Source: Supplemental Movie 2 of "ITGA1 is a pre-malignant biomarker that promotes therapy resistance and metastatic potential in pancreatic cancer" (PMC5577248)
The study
The authors use cultured human pancreatic ductal adenocarcinoma cell lines, knock down the collagen-binding receptor subunit ITGA1 with shRNA, and test what it does in cell behaviour on different substrates.

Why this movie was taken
It is one of three movies (1-3) of the single-cell motility assay. PANC1 cells carrying either a scramble control shRNA or one of two ITGA1-specific shRNAs were plated sparsely on collagen (3 µg/mL), left overnight (at least 16 h), and then filmed for 24 h; velocity and displacement were measured from such films. The three movies probably correspond to the three lines, but neither the caption nor the frames say which line this one shows; by order it may be the first ITGA1 shRNA. Single panel, transmitted light (it looks like phase contrast), no fluorescent marker. The file has 144 frames, which would be about 10 min apart if it covers the full 24 h. No clock or scale bar.

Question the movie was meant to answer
How do individual cells of this line move on collagen over a day, for comparison with the other lines?

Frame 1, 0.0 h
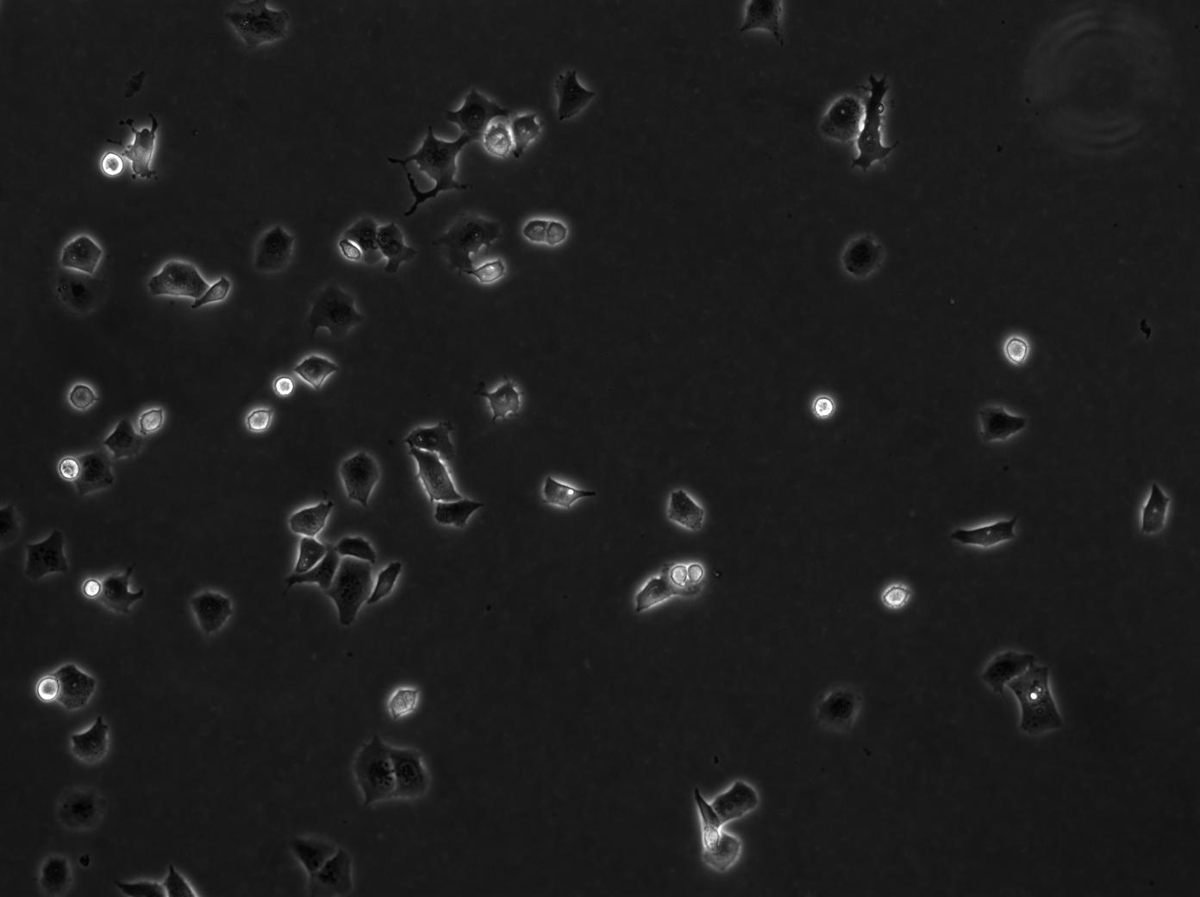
These PANC1 pancreatic cancer cells sit on a thin collagen coat, which they can grip through β1 integrins. ITGA1 encodes α1, which pairs with β1 to make one of the collagen receptors; α2β1 is another in many epithelial cancer cells. Bound integrins connect collagen to actin through talin and signal through FAK and Src. To crawl, a cell pushes out an actin-driven front, anchors it, pulls with myosin and releases its rear, so too little or too much grip can both slow it. The assay asks how far and fast cells move when α1 is depleted, but this film's line is unconfirmed.

After their night of attachment, most cells have spread into thin, dark polygons with pointed corners, so they adhere to the substrate whatever their α1 level; other receptors may contribute. A few are elongated, but most lack an obvious front and rear, and one frame cannot show motion. Many stand alone, while others touch in pairs or small islands, where cell-cell contact could restrain movement. The scattered bright, haloed cells are round and thick: they could be preparing to divide, poorly attached or dying. The closely paired round cells are probably recent daughters, which later frames can test by whether they respread.

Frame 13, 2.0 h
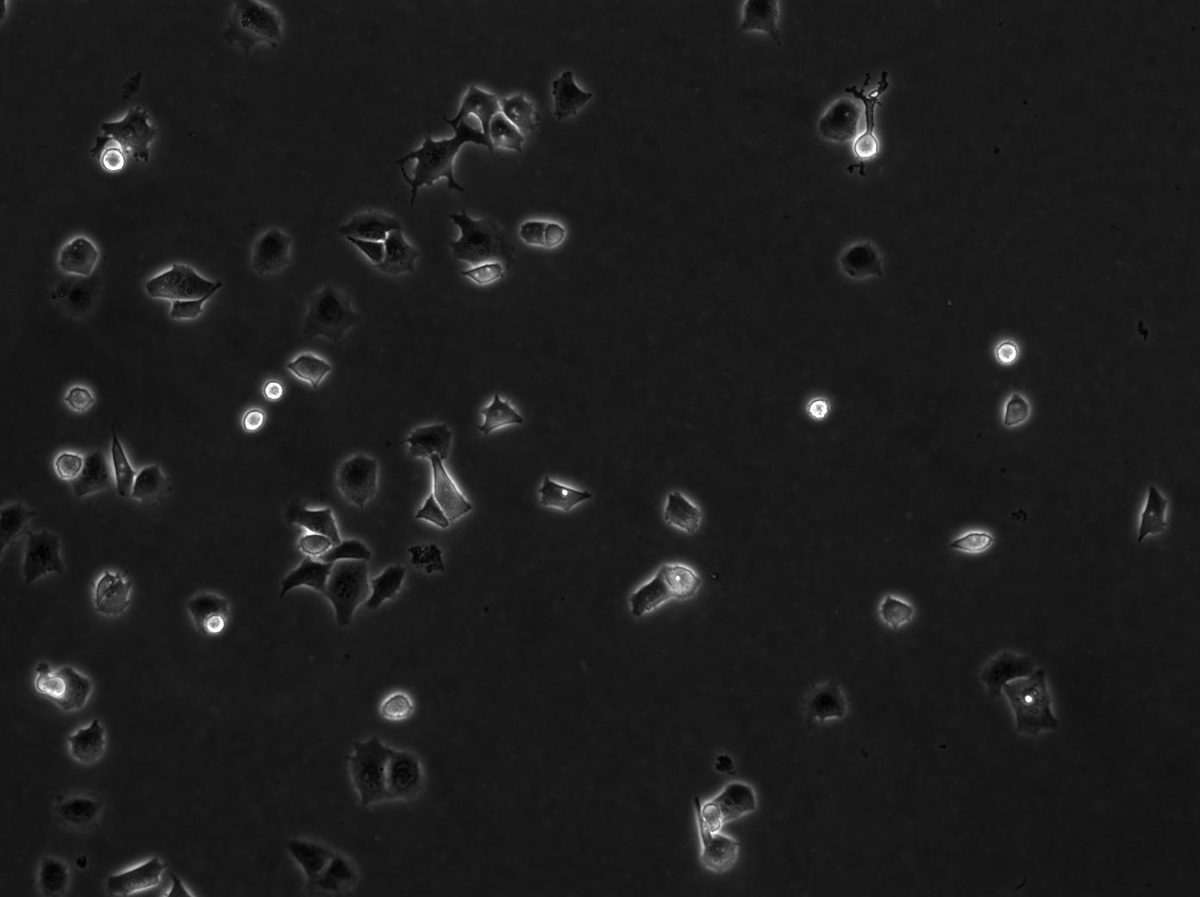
Over these two hours the cells work mostly on shape, not travel: they extend and withdraw edges while most bodies stay near where they started. Protrusion and contraction are active but seldom settle into one lasting front. The liveliest exception is a touching pair on the left, whose brighter member spreads and then narrows into a spindle as the two rearrange around each other and drift more than a cell length.

The ball on the lower-left polygon starts to divide but does not finish cleanly: it elongates, is two bodies at 1.0 h, blebs strongly, and by 2.0 h is drawing back into one mass. An aborted cytokinesis is the likeliest reading; nuclei are not visible. Another ball appears on a lone polygon by 0.2 h, probably a loose rounded cell that settled there.

Late in the interval, the long cell beside a rounder neighbour pulls its body into a bright ball at one end, leaving a thin process and branched, still-attached tips. Contraction has probably outpaced adhesion release; mitotic rounding is also possible. Conversely, an isolated bright cell flattens into a polygon, so rounding need not mean death.

The isolated round pair has not respread, which weakens my suggestion that such pairs are recent daughters. None of this yet isolates α1's contribution.

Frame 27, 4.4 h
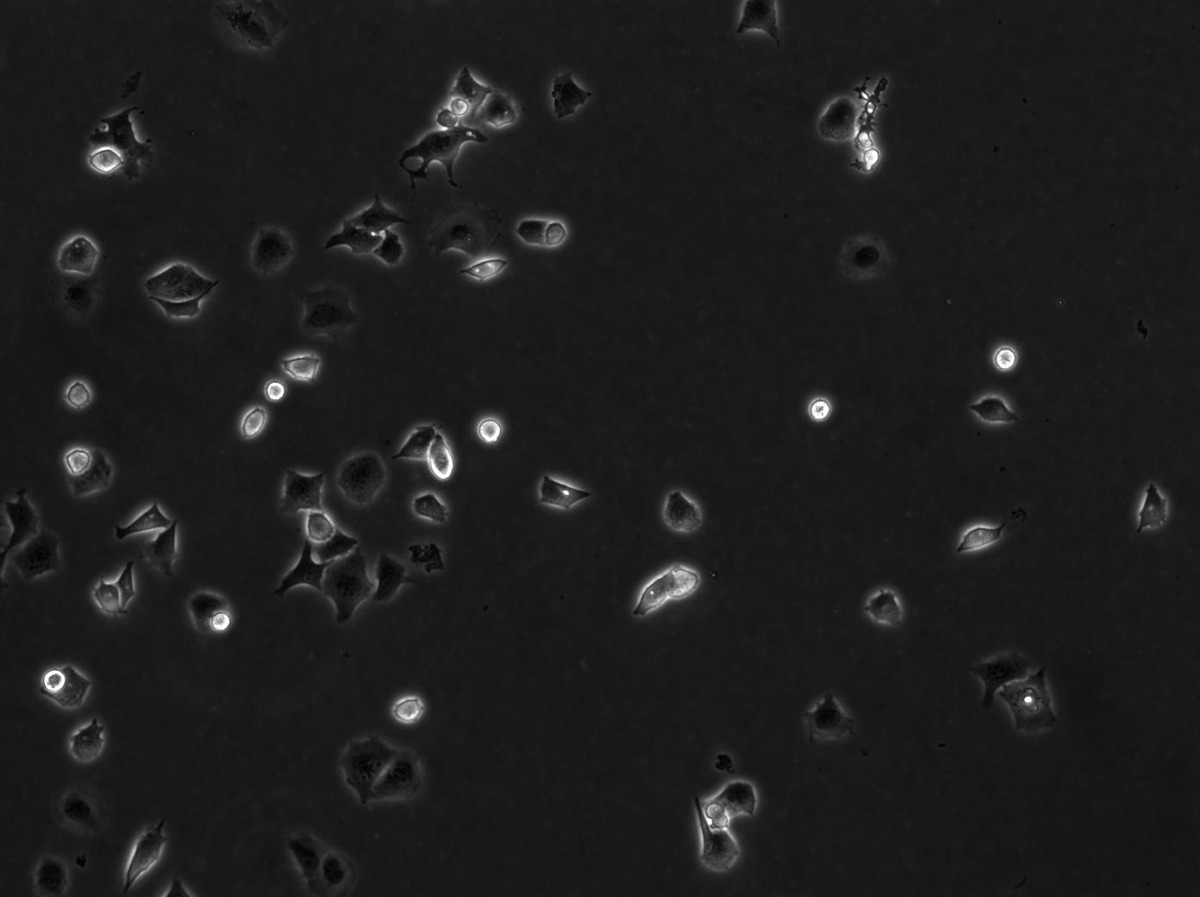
Division and adhesion remodelling now account for much of the change, while net travel stays small. In the upper island, one cell rounds by about 3 h and two small round bodies sit side by side by 4.0 h, most simply mitosis and cytokinesis. Division can also fail: the lower-left ball that had split in two is one smooth ball again by 2.2 h and stays single. In the small pair nearby, a round cell slides over its spread neighbour and respreads on the far side by about 3.4 h; there were two cells from the start, so this is movement, not division. Rounding is not always mitotic either: the isolated cell above the lower pair balls up, then starts to loosen again, still single.

Contraction can be abrupt. In the central trio, the long cell lets go of its lower neighbour and shortens against the upper one between 4.0 and 4.4 h, probably as myosin tension outpaces weakening contacts. A nearby polygon first elongates, then rounds within half an hour; its fate is open. The earlier balled cell separates into bright lobes along its old tips, which fits either division or apoptosis.

The clearest travel is by the touching left pair, which shifts roughly a cell length while rearranging.

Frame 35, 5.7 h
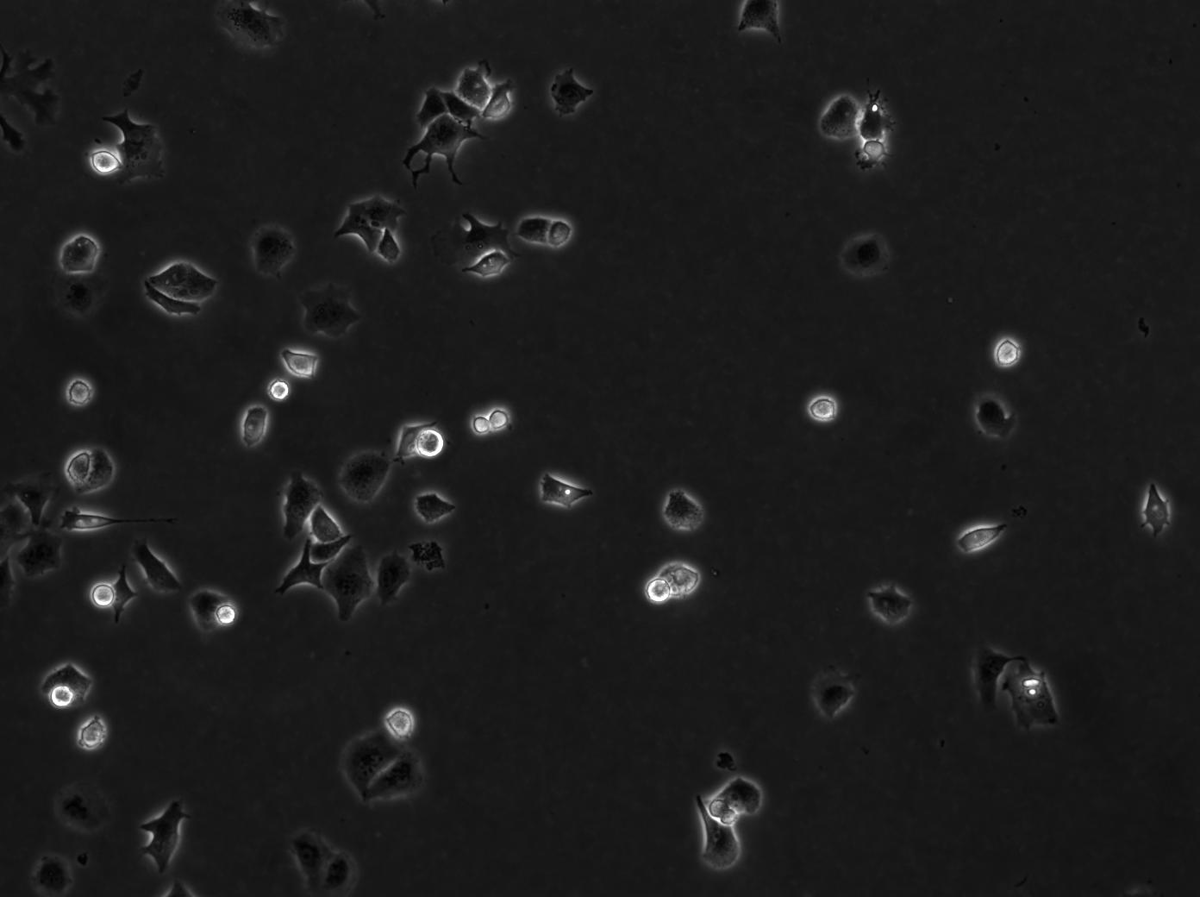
One cell now polarises and truly crawls. The upper of two touching cells near the left edge peels from its neighbour, elongates by 4.9 h, and carries its body about a cell length toward the left-hand group. Its tail tip stays almost where its rear began, drawn into a thin process, so its front advances faster than its rear adhesions release.

Elsewhere, division still dominates. A round cell beside the central group becomes two between 4.5 and 4.9 h, and the upper island's small round bodies have spread into polygons, supporting mitosis there. A central cell rounds by 4.9 h and stays round, probably in mitosis; members of two other pairs round later, their fates open.

The lobed cell at upper right now looks like a division: one part has flattened and the other remains rounded, suggesting daughters respreading along the mother's still-attached retraction fibres rather than apoptosis.

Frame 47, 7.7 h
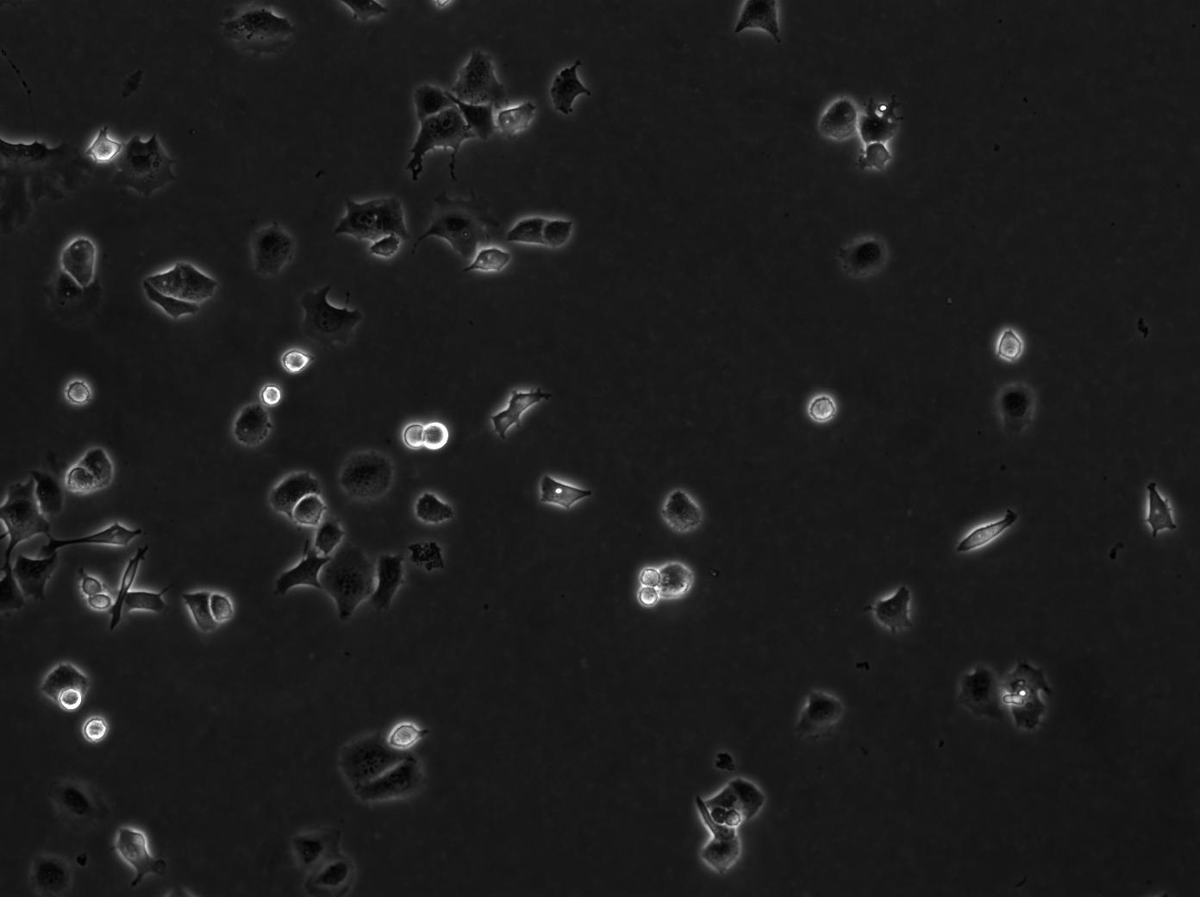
Division continues while motility stays local and reversible. A round cell in the left group pinches into two small bodies by about 6.0-6.4 h, and the round member of the lower central cluster does so by 6.7 h, about an hour after rounding, consistent with cytokinesis. The upper-right daughters flatten further, supporting respreading.

The earlier crawler does not persist: it pulls in its long tail by 6.0 h, compacts, then extends back toward where it came from. Releasing the stretched rear probably collapsed its polarity, and a new front formed on the other side, which lowers net displacement. The lower-left cell narrows into a spindle before broadening slightly leftward.

Rounding has mixed causes. The central round cell has now stayed round for nearly 3 h, so my mitosis reading is less secure; delayed mitosis or loss of adhesion also fits. Its spread neighbour gradually retracts into a second ball, so this pair is not yet evidence of division. The ball that had settled on the lone polygon near the left group instead flattens after 7.0 h, undivided, so a long-rounded cell can still regain its grip.

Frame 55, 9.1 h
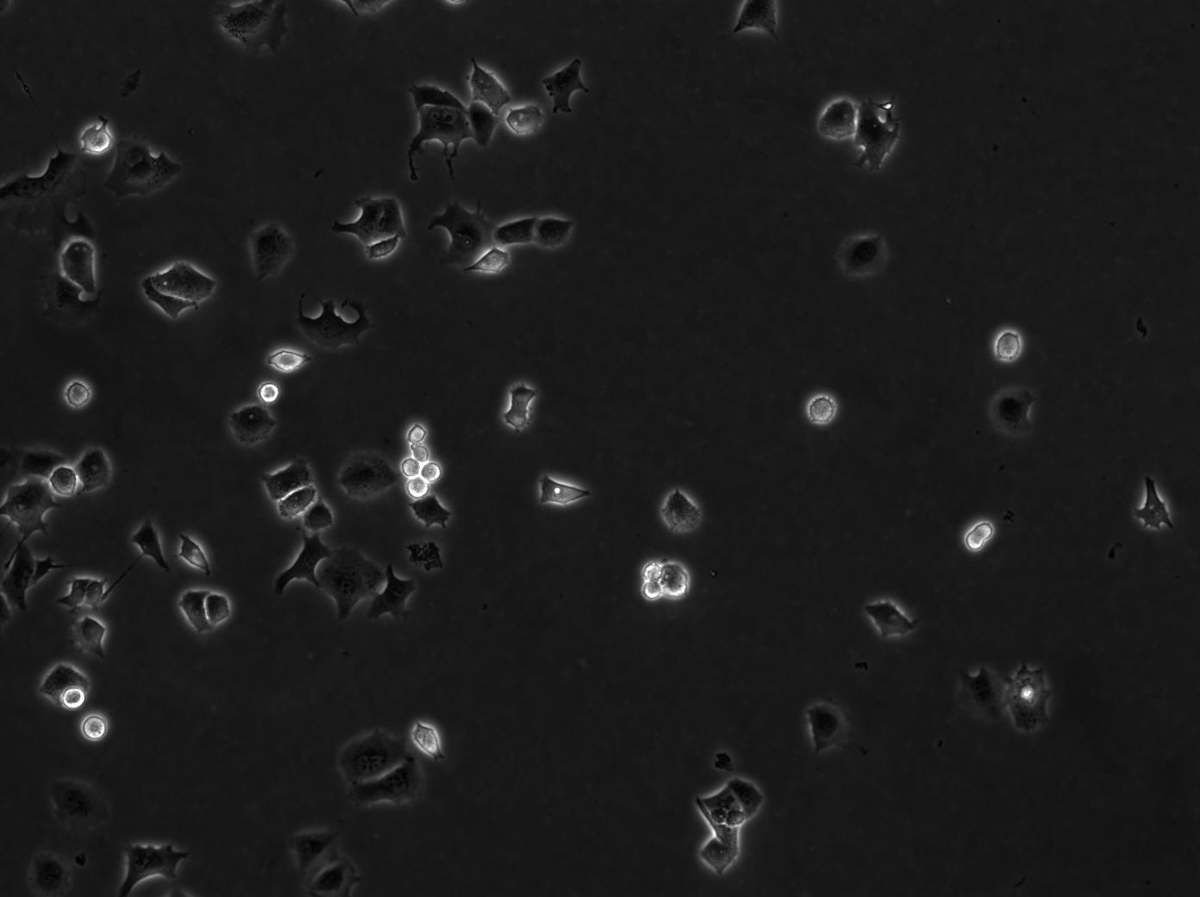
Motility now becomes more productive in the left-hand tangle. The long-tailed cell pushes rightward while its rear still grips the left group; the tail thins to a thread by 8.6 h and is gone by 9.1 h, leaving a compact spindle more than a cell length ahead. The upright spindle beside it carries its body toward the opposite end, trailing its own thread, and a third cell moves down and left. Fronts and myosin pulling seem adequate here; slow rear release is probably what limits them.

In the central round pair, the larger ball, round for nearly 4 h, erupts into blebs at 8.4 h while its smaller neighbour stays smooth; by 8.6 h five smooth round bodies sit together. About four may therefore come from one cell, which suggests multipolar division after a long mitotic arrest, though apoptotic fragmentation remains possible; respreading would decide.

The right-hand spindle cell rounds by 8.4 h and is pinched by 9.1 h, consistent with normal mitosis.

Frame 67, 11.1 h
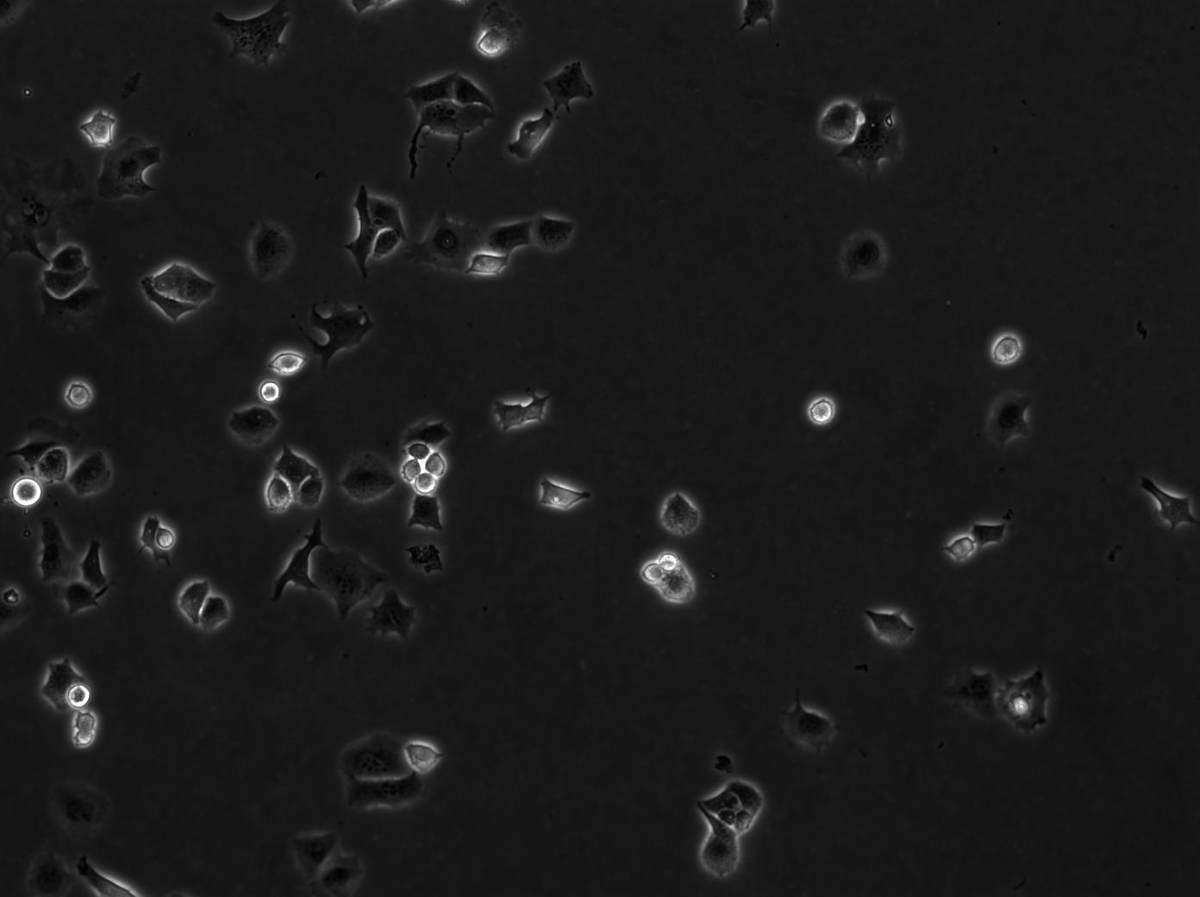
Division and migration run side by side here, but not every division is completed. The right-hand pinched cell blebs vigorously at 9.4-9.6 h, then spreads as two daughters by 10.7 h, so cortical blebbing accompanied its exit from mitosis rather than death. The isolated round cell at lower left is two bodies by 9.6 h, yet they press together again from about 10.7 h and share one outline by 11.1 h, so its furrow is probably regressing. A broad cell in the left group retracts after 10.1 h into a near-perfect sphere, probably entering mitosis.

In the central cluster, the uppermost body flattens by 10.1 h while four others stay round. That favours viable daughters over apoptotic fragments, though it does not prove multipolar division.

Travel is real but often lacks persistence. The compact spindle, having just lost its tail, rounds by 9.4 h, drifts to the nearby pair, then turns back to join the other spindle, so rear release again precedes lost direction. By contrast, the cell below the tangle crawls steadily outward and appears to leave the field after 10.4 h. Two upper-island cells round and detach: one moves about a cell length away, while the other hardly shifts and meets a lone polygon through a thin process.

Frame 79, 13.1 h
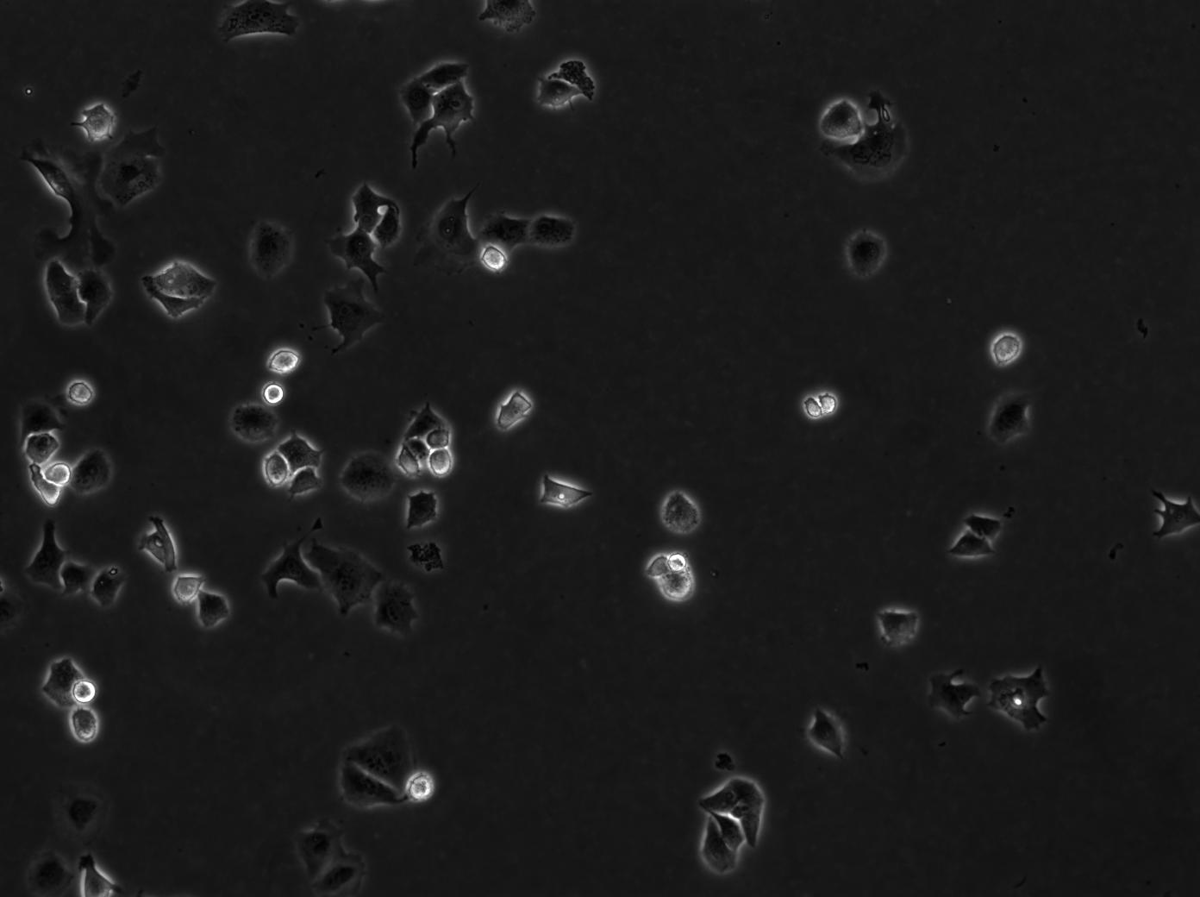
Cells are leaving mitosis and re-gripping the collagen, while travel remains mostly about a cell length or less. The left-group sphere stays smooth until 12.4 h, blebs violently at 12.8 h, and is two bodies starting to spread by 13.1 h. The sequence fits my mitosis reading: the contractile cortex probably tears briefly from the membrane as division ends. The isolated round cell right of centre pinches at 12.4 h and is two bodies by 12.9 h. The lower-left cell that had split instead keeps one smooth outline throughout, which supports a regressed furrow and so possibly a binucleate cell.

In the central cluster, several of the four round bodies flatten into polygons. This strengthens the case for living daughters over apoptotic fragments, but doesn't establish a multipolar spindle.

Rounding again need not mean division: the small cell beside the broad lower pair rounds by 11.7 h, partly relaxes, then rounds again and shifts along its neighbour, still single.

The detached upper-island cell that had touched a lone polygon closes the gap by 11.7 h and stays in contact, so contact may now limit its displacement. The lower-right pair instead opens a gap as the dimmer cell contracts, at least briefly pulling away from its partner.

